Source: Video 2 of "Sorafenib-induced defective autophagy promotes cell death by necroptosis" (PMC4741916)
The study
The authors treat cultured human prostate cancer cell lines with sorafenib, a multi-tyrosine kinase inhibitor, and study autophagy and cell death. DU145 cells were already reported to lack Atg5, a protein needed for normal attachment of lipid to LC3.

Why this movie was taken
It follows living DU145 cells stably expressing GFP-LC3 by confocal microscopy in a heated chamber. Green is GFP-LC3, a reporter of the autophagy protein LC3; its signal can be spread through the cell or gathered in spots, which are conventionally read as autophagic structures. The methods also mention a mitochondrial dye, but only green is seen in the frames supplied. Treatment is probably 20 µM sorafenib, but the file is not labelled and an untreated control cannot be excluded. Single panel; printed clock from 0h to 14h, 15 frames, about one per hour. No scale bar is seen.

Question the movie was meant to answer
How are the GFP-LC3 signal and the cells' appearance over the hours of recording, and does either change?

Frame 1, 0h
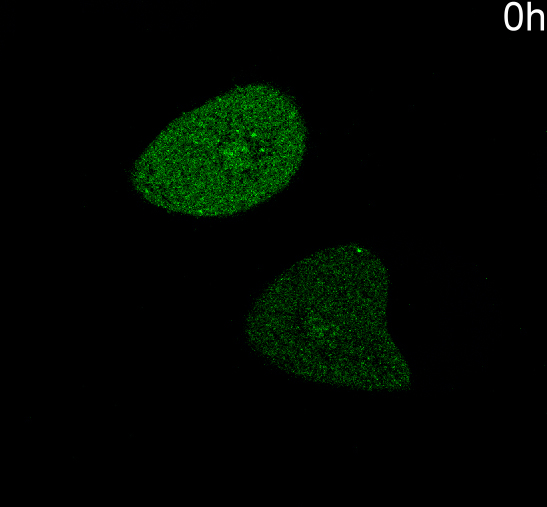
Two DU145 prostate cancer cells expressing GFP-LC3 begin the recording with the reporter almost entirely dispersed, the pattern expected of soluble, unlipidated LC3. In cells with intact autophagy, the Atg12–Atg5–Atg16L1 complex helps couple LC3 to phosphatidylethanolamine on growing autophagosome membranes, which concentrates the reporter into spots before the vesicles fuse with lysosomes. DU145 cells are reported to lack functional Atg5, so this step should be largely blocked. The experiment therefore asks whether LC3 still gathers, and how the cells fare, under what is probably sorafenib, a kinase inhibitor that stresses cells.

At 0h both cells are well spread with smooth, continuous margins and neither shows blebbing or shrinkage. One is oval; the dimmer one has a concave side and a drawn-out corner because it fits around a third cell, which carries almost no reporter and is only just detectable. Expression therefore varies widely in this culture. The signal fills each reporter cell without a clearly outlined nucleus, consistent with GFP-LC3 entering the nucleus as well as the cytosol. Small dark gaps around a slightly brighter central patch in the brighter cell may be organelles or vesicles that exclude the reporter. The few bright specks cannot be called autophagosomes: without Atg5, small GFP-LC3 aggregates are at least as likely, and some may be detector noise.

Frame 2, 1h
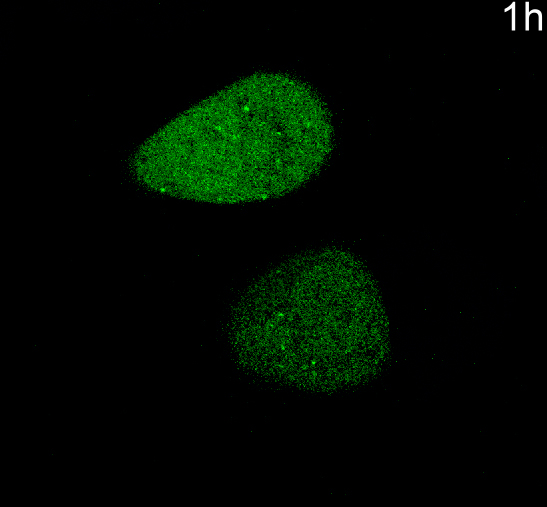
Both DU145 cells are remodelling their attachment to the dish while GFP-LC3 stays almost entirely dispersed. The dimmer cell has withdrawn its drawn-out corner and lost its concave side, so it now meets its nearly reporter-free neighbour along a straighter border and has a compact, rounded outline. The brighter cell has instead lengthened into a teardrop, its broad end advancing while the narrow end stays nearly in place. This probably reflects ordinary actin-driven protrusion and release of adhesions. Early drug stress could contribute, but the two cells change differently and neither blebs or collapses, so this is not evidence of dying.

A few compact specks are somewhat clearer, mainly in the dimmer cell, but the dispersed signal also rises in both cells, by roughly a quarter in the brighter and nearly 40% in the dimmer. A rise shared by both cells, together with softer edges, fits a shift in focus or detection better than new reporter, so neither the specks nor the brightening shows LC3 being recruited to membranes. Small aggregates remain as likely as vesicles in cells lacking Atg5. The brighter cell's central patch is no longer distinct, so it was probably a transient or focus-dependent feature.

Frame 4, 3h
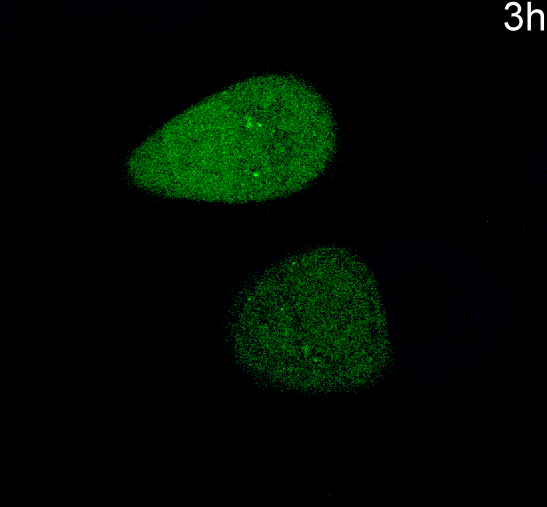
Both DU145 cells have largely settled after their earlier reshaping and keep nearly the same teardrop and rounded outlines through 3h, with areas changing by only a few per cent. Stable spreading without blebbing or shrinkage suggests that adhesion and the cortex remain intact, so if sorafenib is present it has not yet produced visible injury.

A faint second signal at 2h and 3h, possibly the mitochondrial dye, marks cytoplasm and leaves nuclei dark, which settles the layout. The brighter cell's nucleus fills its narrow half and its mottled broad half is cytoplasm. The dimmer cell presses its nuclear side against a neighbour that has a nucleus of its own but almost no GFP-LC3. In both reporter cells GFP-LC3 is about 1.1–1.2 times stronger over the nucleus than over cytoplasm, the direction known for soluble EGFP-LC3, including a form that cannot be lipidated (PMC2843706). The reporter is therefore mostly soluble.

In the brighter cell, the few remaining specks lie in the cytoplasmic half, with a small cluster there at 3h, where trafficking vesicles or clumped protein could both collect. The dimmer cell's specks appear in different places at 2h and 3h and do not increase. Hourly sampling cannot tell whether individual specks move, turn over or leave the focal plane, so there is no sustained rise in LC3 recruitment.

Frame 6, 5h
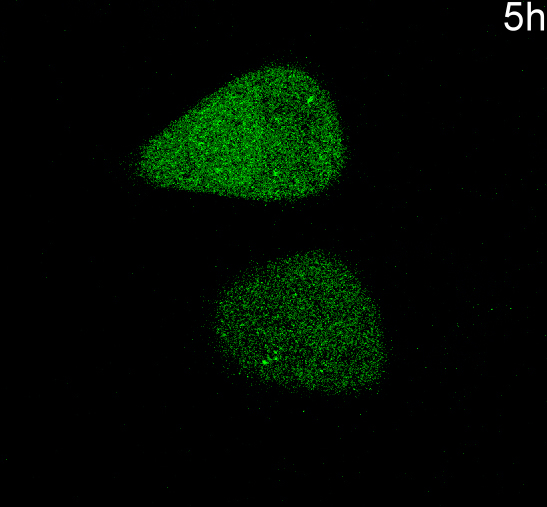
The brighter cell becomes slightly more polarized, its broad end edging forward while the narrow end tapers and draws in, as expected if actin protrusion at one side is coupled to contraction and adhesion release at the other. The dimmer cell shifts away from its nearly reporter-free neighbour, advancing on its free side and rounding off the flank that faces the neighbour by 5h. Its area hardly changes, so this is displacement rather than further spreading. The two cells move in opposite directions, so this is not drift of the dish. Neither blebs or shrinks, so both still control their cortex and adhesion.

GFP-LC3 specks are somewhat clearer at 4h, but by 5h the brighter cell has only one or two and the dimmer one a small group near its margin. LC3 recruitment is therefore not building up. In the brighter cell, most specks stay in the mottled cytoplasmic half, while the neighbouring nuclear region remains more uniform and richer in reporter. The grainier signal at 5h extends outside the cells, so it does not indicate increased reporter.

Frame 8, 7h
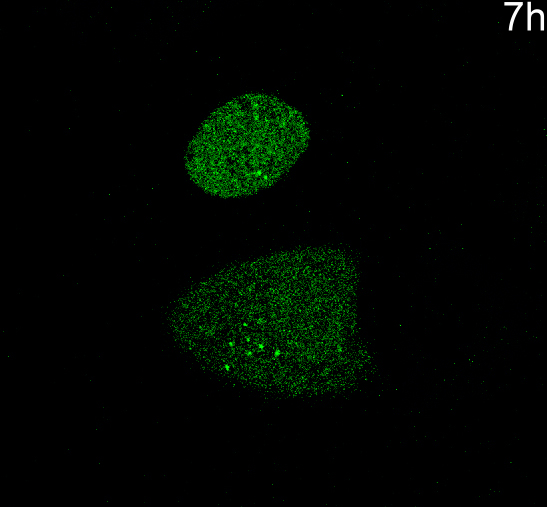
The brighter DU145 cell abruptly gives up its spread, polarized form. At 6h it is still attached and stretched, with its narrow end extended again into a blunt tail and its reporter-rich oval nucleus clear beside the mottled cytoplasm. By 7h it is a compact, sharp-edged oval covering a little over 40% of the earlier area, and the nuclear zone is no longer distinct. Adhesion release and cortical contraction probably drive this. Entry into mitosis would do both and blur the nuclear boundary, but no chromosomes are resolved; drug-induced detachment or early death is also possible. The margin shows no blebs, and the retained GFP-LC3 argues against membrane rupture so far.

The dimmer cell spreads into a wedge, about a fifth larger by 6h, tapering on the side away from its nearly reporter-free neighbour. Its specks rise from about three to seven or so, clustered in the cytoplasm of its tapered half. This is the first hint of LC3 gathering, as aggregates or on membranes, though a focus change could contribute.

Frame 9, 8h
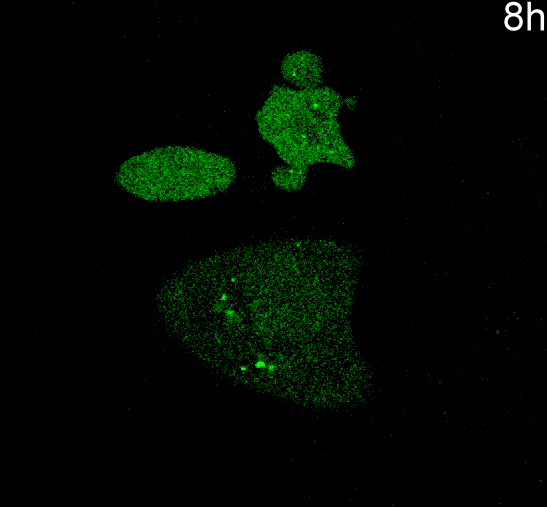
The brighter DU145 cell has most likely divided, which favours mitotic rounding as the explanation for its contraction at 7h. In its place are two separate bodies of similar GFP-LC3 brightness, as expected if cytokinesis shared one cytoplasm between daughters. The smooth one covers only about two-thirds of the area of the other, but a single optical section through cells of different height cannot show unequal division. An arriving neighbour is unlikely, since the cells around this pair carry almost no reporter; chromosomes and the furrow were not seen, so apoptotic fragmentation is not strictly excluded.

One presumed daughter is a smooth ellipse. The other bears rounded blebs and a drawn-out corner. In other cultured cells, daughters commonly bleb as cortical contraction relaxes and they respread, though persistent blebbing here would point to injury. Reporter fills the blebs, so they still hold cytoplasm.

The undivided, dimmer cell stays well spread, and its flank, now concave, is parting from the neighbour it had pressed against. It still has about seven specks, all outside the reporter-rich nucleus, but they have separated into two groups and a few look larger and brighter. LC3 material may be clustering or merging, either as aggregates or on membranes; the count itself has not risen. Spots still hold only about 5% of the cell's signal.

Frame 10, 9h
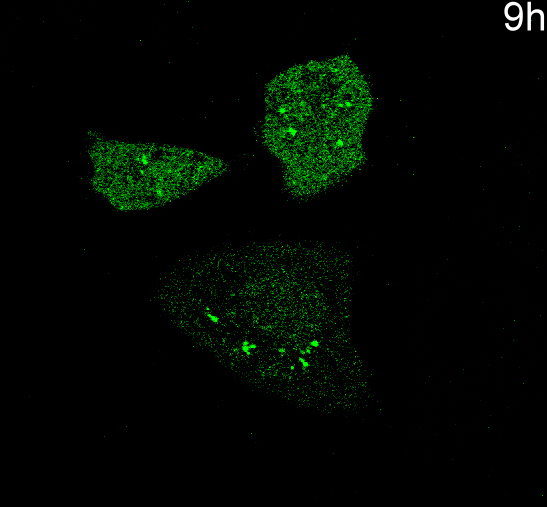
Both presumed daughters are respreading, which makes mitosis much the better explanation for the earlier rounding and argues against apoptotic fragmentation. The blebbed daughter has taken back its rounded blebs and flattened into a broad, angular cell. Its smooth sister is now a wedge, tapering toward the other daughter and with its broad edge facing away, as expected if sisters rebuild adhesions and protrude apart after cytokinesis. The blebbing was therefore probably transient cortical relaxation rather than injury. The undivided cell is now clearly separated from its former neighbour by an open gap.

GFP-LC3 is now more clustered in all three cells. The undivided cell carries roughly ten spots, several of them enlarged or irregular groups, strung through the cytoplasm along one side of its nucleus. The larger daughter has about four or five distinct spots and its sister two or three. Dispersed reporter looks weaker in all three, but spots have not visibly used it up. The daughters' summed signal does not fall, so spreading thinner explains their dimming. In the undivided cell the spots gain only about a tenth of what the dispersed pool loses, so flattening, focus, detection or bleaching matters more. With Atg5 reportedly absent, aggregates are the likelier reading: human cells that cannot lipidate LC3 still form large LC3 bodies, by trapping the unlipidated protein on p62 aggregates (PMC6625982).

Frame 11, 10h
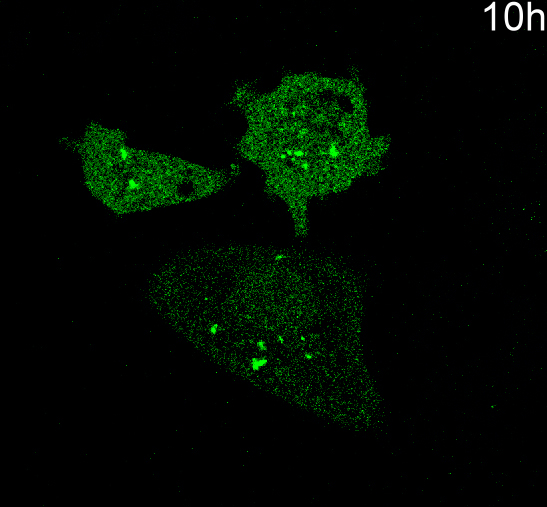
The larger presumed daughter is now probing its surroundings, pushing a blunt arm toward the undivided cell and broad or frayed lobes from its other sides. The arm reaches well past the 9h margin, so it is a real extension, probably actin-driven, rather than a strand left by retraction. The top margin has drawn in. The smaller sister adds a lobe at its outer end, and its tapered tip nearly reaches the larger daughter.

Both daughters now contain rounded gaps that exclude GFP-LC3, one in the smaller and an adjoining pair in the larger. These are probably vacuoles, swollen endosomes or macropinosomes, and without a bright rim they give no sign of LC3 coating.

The larger daughter's spots now sit mostly in one central group plus a larger clump, and its sister has two brighter spots. The undivided cell has about seven spots, fewer than at 9h, but one is a large irregular clump, which suggests merging or regrouping of aggregates or LC3-bearing membranes. Dispersed signal recovers slightly in the undivided cell while its spots persist, as expected if much of its 9h dimming came from focus or detection.

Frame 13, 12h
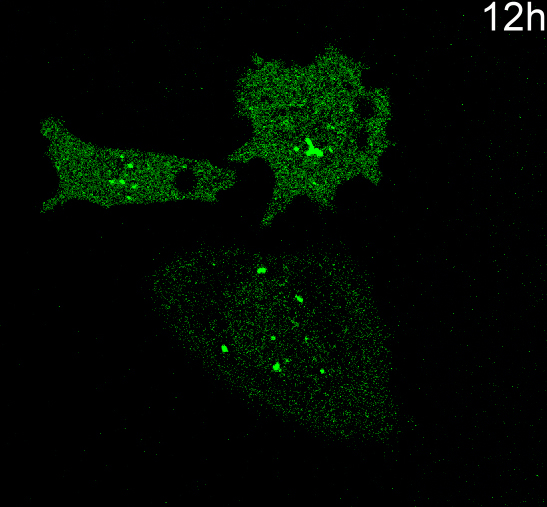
GFP-LC3 material is regrouping rather than steadily accumulating. In the larger daughter, separate central spots draw together, and by 12h most form one large, branched clump with a few small satellites, while their combined area stays about the same. This suggests inward transport and clustering, or coalescence, near the cell centre. Its sister does the reverse: two bright spots give way to two faint ones at 11h, then about six small ones. The undivided cell gathers several spots into a tight group at 11h, but by 12h they are scattered, including on its opposite side. Such reversible clustering fits mobile bodies, though focus contributes, and neither aggregates nor LC3-bearing membranes are excluded.

All three cells stay motile and intact. The larger daughter's arm and a short peak from the undivided cell nearly meet at 11h, then separate, possibly through contact-triggered retraction. The smaller sister lengthens between two anchored-looking corners.

Both daughters' reporter-free vacuoles swell by 11h, each to nearly three times its 10h area. The sister's then holds its size, whereas the larger daughter's pair, close under its outer margin, shrinks by 12h. Fusion and growth followed by emptying at the surface or collapse would do this, though vacuoles could also leave the focal plane. Neither has a bright rim, so LC3 coating is still not seen.

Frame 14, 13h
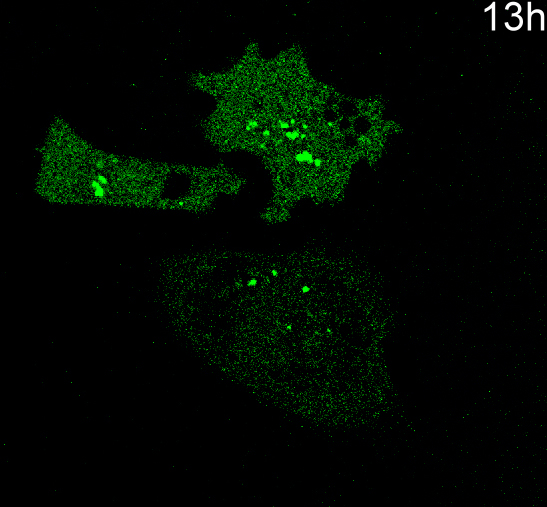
GFP-LC3 material now increases in both daughters rather than only regrouping. The larger daughter's single branched clump gives way to about ten spots, including two or three large irregular ones, strung across the cell centre. Their combined area exceeds that of the 12h spots by roughly 40%, so simple break-up is not enough: LC3 is probably still joining aggregates or membranes, or bodies have moved into focus. Its sister's six small spots are mostly replaced by one lobed clump, with a small spot near the vacuole, and its spot area also rises by about half or more. The undivided cell goes the other way, dropping to about five spots and roughly half the spot area.

The larger daughter now has a cluster of several small, rounded, reporter-free gaps on the side away from its sister, in place of fewer, larger ones, and the sister's vacuole has widened. Swollen endosomes or macropinosomes are likely; still unrimmed, they show no LC3 coating. Vacuolation could reflect drug stress: in hepatic stellate cells sorafenib swells the endoplasmic reticulum into vacuoles (PMC7862314), so dilated reticulum is another candidate. Both daughters remain motile: the larger withdraws its process beside its sister and extends another higher up, while the sister fills the gap between its outer corners with a broad edge.

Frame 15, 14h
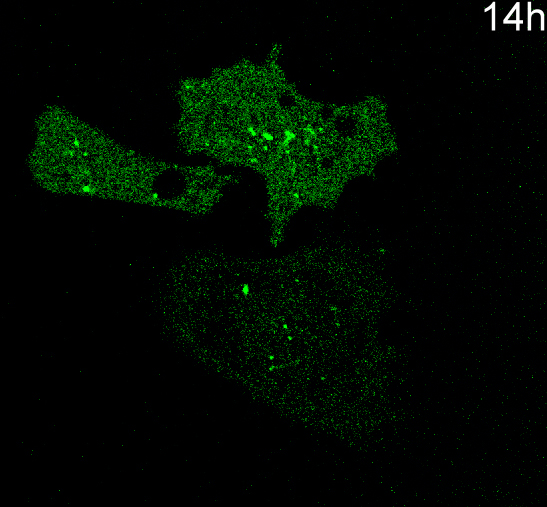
GFP-LC3 spots keep reorganising without further build-up. The larger daughter still has about ten, but its largest clump is gone and the rest are mostly smaller, irregular bodies across the centre. Their combined area is no greater than at 13h, so that rise may have been regrouping or focus rather than continuing recruitment. The sister's lobed clump gives way to a few small spots, and the undivided cell has one bright spot and about five faint ones.

The larger daughter draws its lower process into a thin spike toward the undivided cell and broadens beside its sister, probably by actin-driven protrusion and retraction. Its cluster of gaps is less distinct, whereas the sister's vacuole persists; one spot touches that vacuole's edge, but no LC3 rim surrounds it.

Over 14 hours, LC3 shifts from nearly dispersed to clearly spotted, yet no cell visibly dies. Whether the spots are aggregates or Atg5-independent autophagic membranes, and whether sorafenib caused them, remains unresolved.

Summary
In cells with intact autophagy, Atg5 helps attach LC3 to lipid on growing autophagosomes, gathering dispersed reporter into spots. DU145 cells reportedly lack functional Atg5, so GFP-LC3 should stay mostly soluble, and at 0h it does in both reporter cells. Through 5h they reshape and polarize with only a few specks, and GFP-LC3 is slightly richer over the nucleus, as expected of the soluble form. The dimmer cell is pressed against a neighbour with almost no reporter, from which it has separated by 9h. By 7h the brighter cell contracts to a little over 40% of its area, and by 8h two bodies replace it. Their respreading by 9h makes division the best explanation, with transient blebbing in one daughter.

In the undivided cell, spots become clearer at 7–8h, and by 9h all three cells carry them. From 10h to 14h spots regroup, enlarge or fade differently in each cell: a branched clump forms in the larger daughter at 12h, spot area rises in both daughters at 13h, then falls at 14h. The daughters also form reporter-free vacuoles and keep extending processes. The undivided cell flattens and dims. All three remain intact at 14h.

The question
The movie answers this partly. GFP-LC3 changes from almost wholly dispersed (0h, 5h) to dispersed plus distinct, often enlarged spots (8h, 12h, 14h). The increase is uneven: spot numbers fluctuate after 9h, and the spots hold only a minor part of the signal, roughly a tenth. The dimming of the dispersed pool therefore cannot be read as its transfer into spots. The cells' appearance changes too: one probably divides (7–9h), its daughters become lobed and vacuolated, and the other cell spreads widely. None visibly dies.

The frames cannot show whether spots are lipidated LC3 on autophagic membranes or protein aggregates, nor measure degradation. The paper's other movie, also unlabelled, keeps its reporter diffuse for 12 hours without comparable clumps, rounded vacuoles or a visible division. The clumping here is therefore not inevitable during such imaging, but with two starting cells, one focal plane and uncertain treatment in both movies, no change can be attributed to sorafenib.

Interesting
First, one cell apparently completes division (7–9h) during probable sorafenib exposure. The drug may not block mitosis at this dose, or this cell was already committed. I am fairly confident of division, but not of its relation to treatment. A chromatin label and scoring of many treated and control cells would test both.

Second, rounded, reporter-free vacuoles are clear in both daughters from 10h. The smaller daughter's enlarges and persists, while the larger daughter's swell at 11h, shrink by 12h and become a cluster of small ones at 13h. No comparable one appears in the undivided cell. They could be macropinosomes, swollen endosomes or dilated endoplasmic reticulum, which sorafenib produces in hepatic stellate cells (PMC7862314), or belong to post-mitotic respreading. The gaps are clear; their identity is uncertain. Fluorescent dextran uptake with Rab5, LAMP1 and reticulum markers would help.

Third, large LC3 bodies form and regroup despite reported Atg5 loss. Aggregates are the likelier reading, because human cells unable to lipidate LC3 still trap it on p62 aggregates (PMC6625982), but Atg5-independent membranes are not excluded. The clustering is convincing, the cause is not. Atg5 restoration, p62 staining and correlative electron microscopy would help separate these. Lipidation-defective GFP-LC3 (G120A) would show whether lipidation is needed: spots that persisted with it would point to aggregates.

